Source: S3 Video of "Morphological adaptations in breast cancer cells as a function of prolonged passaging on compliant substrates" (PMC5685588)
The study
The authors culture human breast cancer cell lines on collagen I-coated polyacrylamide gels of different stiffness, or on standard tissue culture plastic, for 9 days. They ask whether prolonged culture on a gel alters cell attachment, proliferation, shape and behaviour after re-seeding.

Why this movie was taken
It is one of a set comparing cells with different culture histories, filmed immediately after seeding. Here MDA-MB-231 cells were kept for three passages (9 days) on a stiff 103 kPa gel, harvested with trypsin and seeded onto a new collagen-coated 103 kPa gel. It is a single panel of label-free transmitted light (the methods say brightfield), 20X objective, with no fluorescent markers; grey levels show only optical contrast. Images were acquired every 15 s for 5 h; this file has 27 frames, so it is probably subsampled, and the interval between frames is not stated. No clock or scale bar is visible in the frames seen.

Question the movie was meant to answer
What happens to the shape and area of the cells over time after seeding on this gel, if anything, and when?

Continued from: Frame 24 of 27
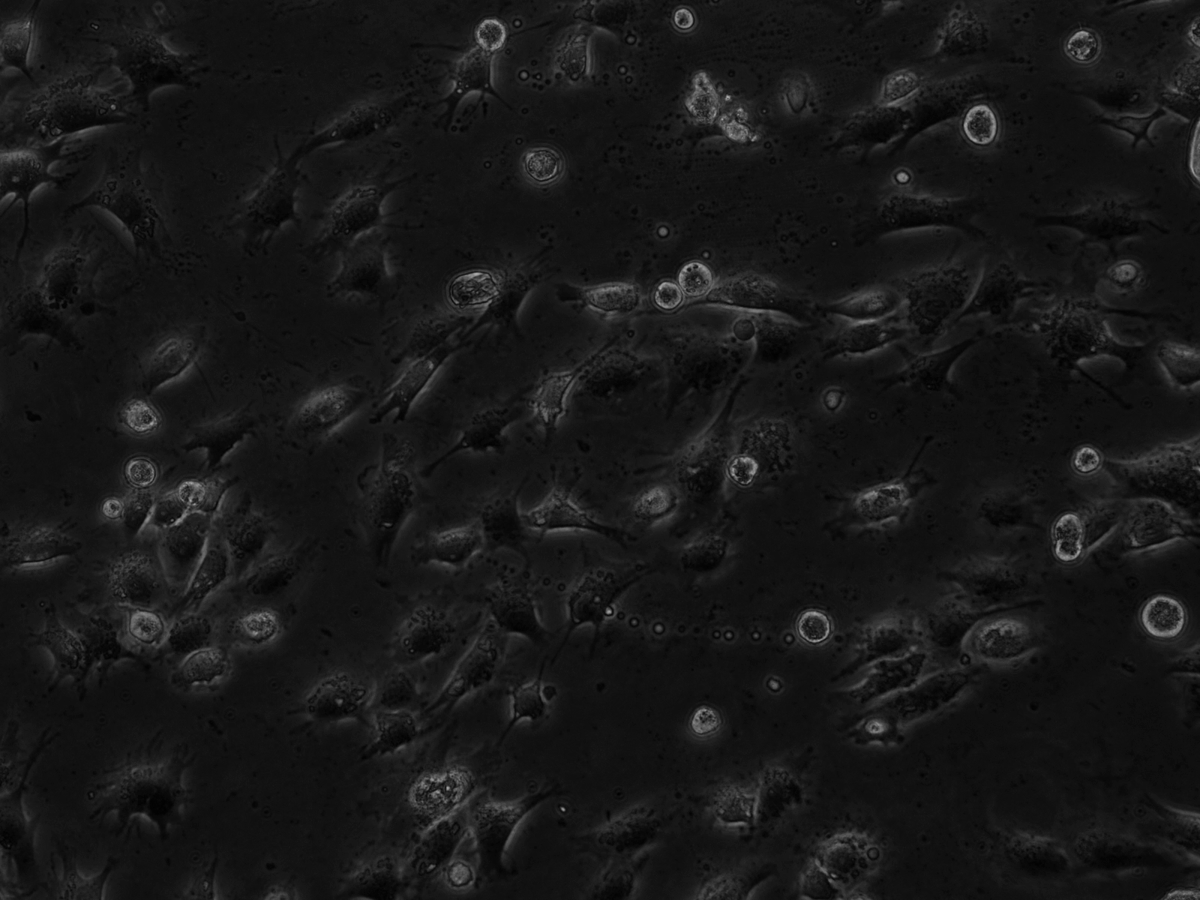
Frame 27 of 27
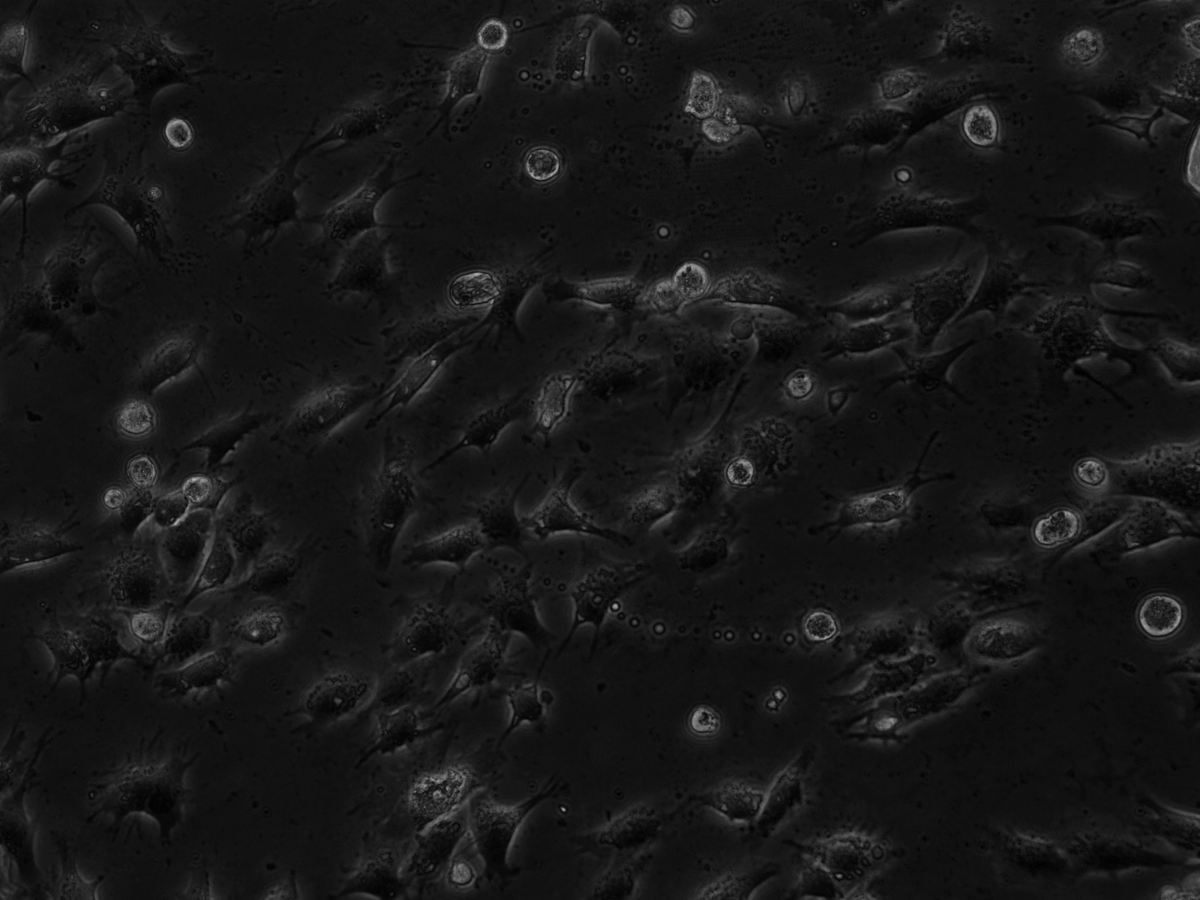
The last adherers are still spreading as the movie ends, while established cells mainly refine their shapes. A round cell near the right edge becomes a low oval, and the smaller sphere on the central chain loses its rim against its unspread partner. The left cell of that chain thins into a dark spindle. The thick two-process cell adds a second long process beside the first, so that end now forks, while its opposite end draws out further. This fits local adhesions holding at several sites while actin protrusion and myosin tension elongate the body.

Two more round cells land, and several old spheres stay compact, so the population never becomes synchronous. Overall, cells flatten and gain area from early on, then become angular or spindle-shaped, each on its own schedule.

The two-lobed body turns, and its waist deepens and then becomes shallow again without the halves separating. A division should have gone on to separate, so a doublet or a failed division fits better. The two upper-centre bodies become smoother in outline but both stay thick; a thin sheet with concave edges extends below them, and it could belong to the flat neighbour they lie on. Cytokinesis with blebbing and apoptosis both remain possible.

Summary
MDA-MB-231 cells attach to collagen, probably through integrins, and spread when actin-driven protrusion overcomes the cortical tension that keeps suspended cells round. If the 27 frames evenly cover the 5 h, each interval is about 11–12 min, so these times are estimates. At frame 1 nearly all cells are compact spheres. The first thin by frames 2–5 (within about 45 min), losing their refractile rims and widening into granular discs. More spread by frame 7 (about 70 min), while new cells keep landing. By frame 12 (about 2 h) early spreaders form corners and concave margins, suggesting that actomyosin pulls between anchored tips. By frame 20 (about 3.7 h) many attached cells are angular or spindle-shaped. To frame 27 (5 h), latecomers flatten, some skipping an obvious disc stage, while established cells mainly refine their processes. Some spheres never spread. Adhesion molecules and forces were not imaged, so the mechanism is inferred from other work.

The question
Cells on this gel flatten, gain area and then become angular or elongated, each on its own schedule. Frames 1, 5 and 7 show the round-to-disc change; frames 12 to 20 show the move to asymmetric shapes; frame 27 shows a mostly spread population with a round minority. The textured area occupied by cells rises from about 9% to 44% of the field, but this includes newly landed cells and a refocus at frame 10, and area per cell was not measured. The movie answers the qualitative question clearly, but the timing only partly: the frame interval is unstated, a companion movie has 43 frames, and continued landing mixes cells of different adhesion ages. In the companion where cells came from plastic onto 103 kPa, many are still round and clustered at the last frame, and on 1 kPa nearly all stay round. That fits effects of culture history and stiffness, but single fields with unknown intervals and different clumping cannot prove either.

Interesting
1. Some spheres stay round for hours, including a large one near the right edge present throughout. Its diameter barely changes, yet it wanders by about half a diameter, so it is probably not firmly anchored. Such cells could be dying, damaged by trypsin, low in integrin or in mitotic arrest. Their persistence is clear; the cause is unknown. Viability dye, surface β1-integrin staining and a DNA label would separate these.

2. The upper-centre sphere, among the largest round cells, elongated and became lobed by frame 16, had three main lobes at frame 18, blebbed violently and ended as two thick bodies with small fragments, lying against a flat neighbour. This could be abnormal, perhaps multipolar, cytokinesis, or apoptosis. Confidence in division is low. Histone-labelled chromatin with a caspase-3/7 reporter would test it.

3. As cells elongate they come to share a roughly common axis. An image-texture alignment score (0 random, 1 parallel) rises from about 0.1 at frame 1 to about 0.4 at frames 20–27, in all four quarters of the field, though the angle varies between them. This could reflect aligned collagen, gel anisotropy or contact guidance. A fixed optical bias would also have shown at frame 1, but optics could still exaggerate flat cells. Confidence is moderate. Measuring individual cell orientations across fields, rotating the dish and imaging the collagen coating would test it.

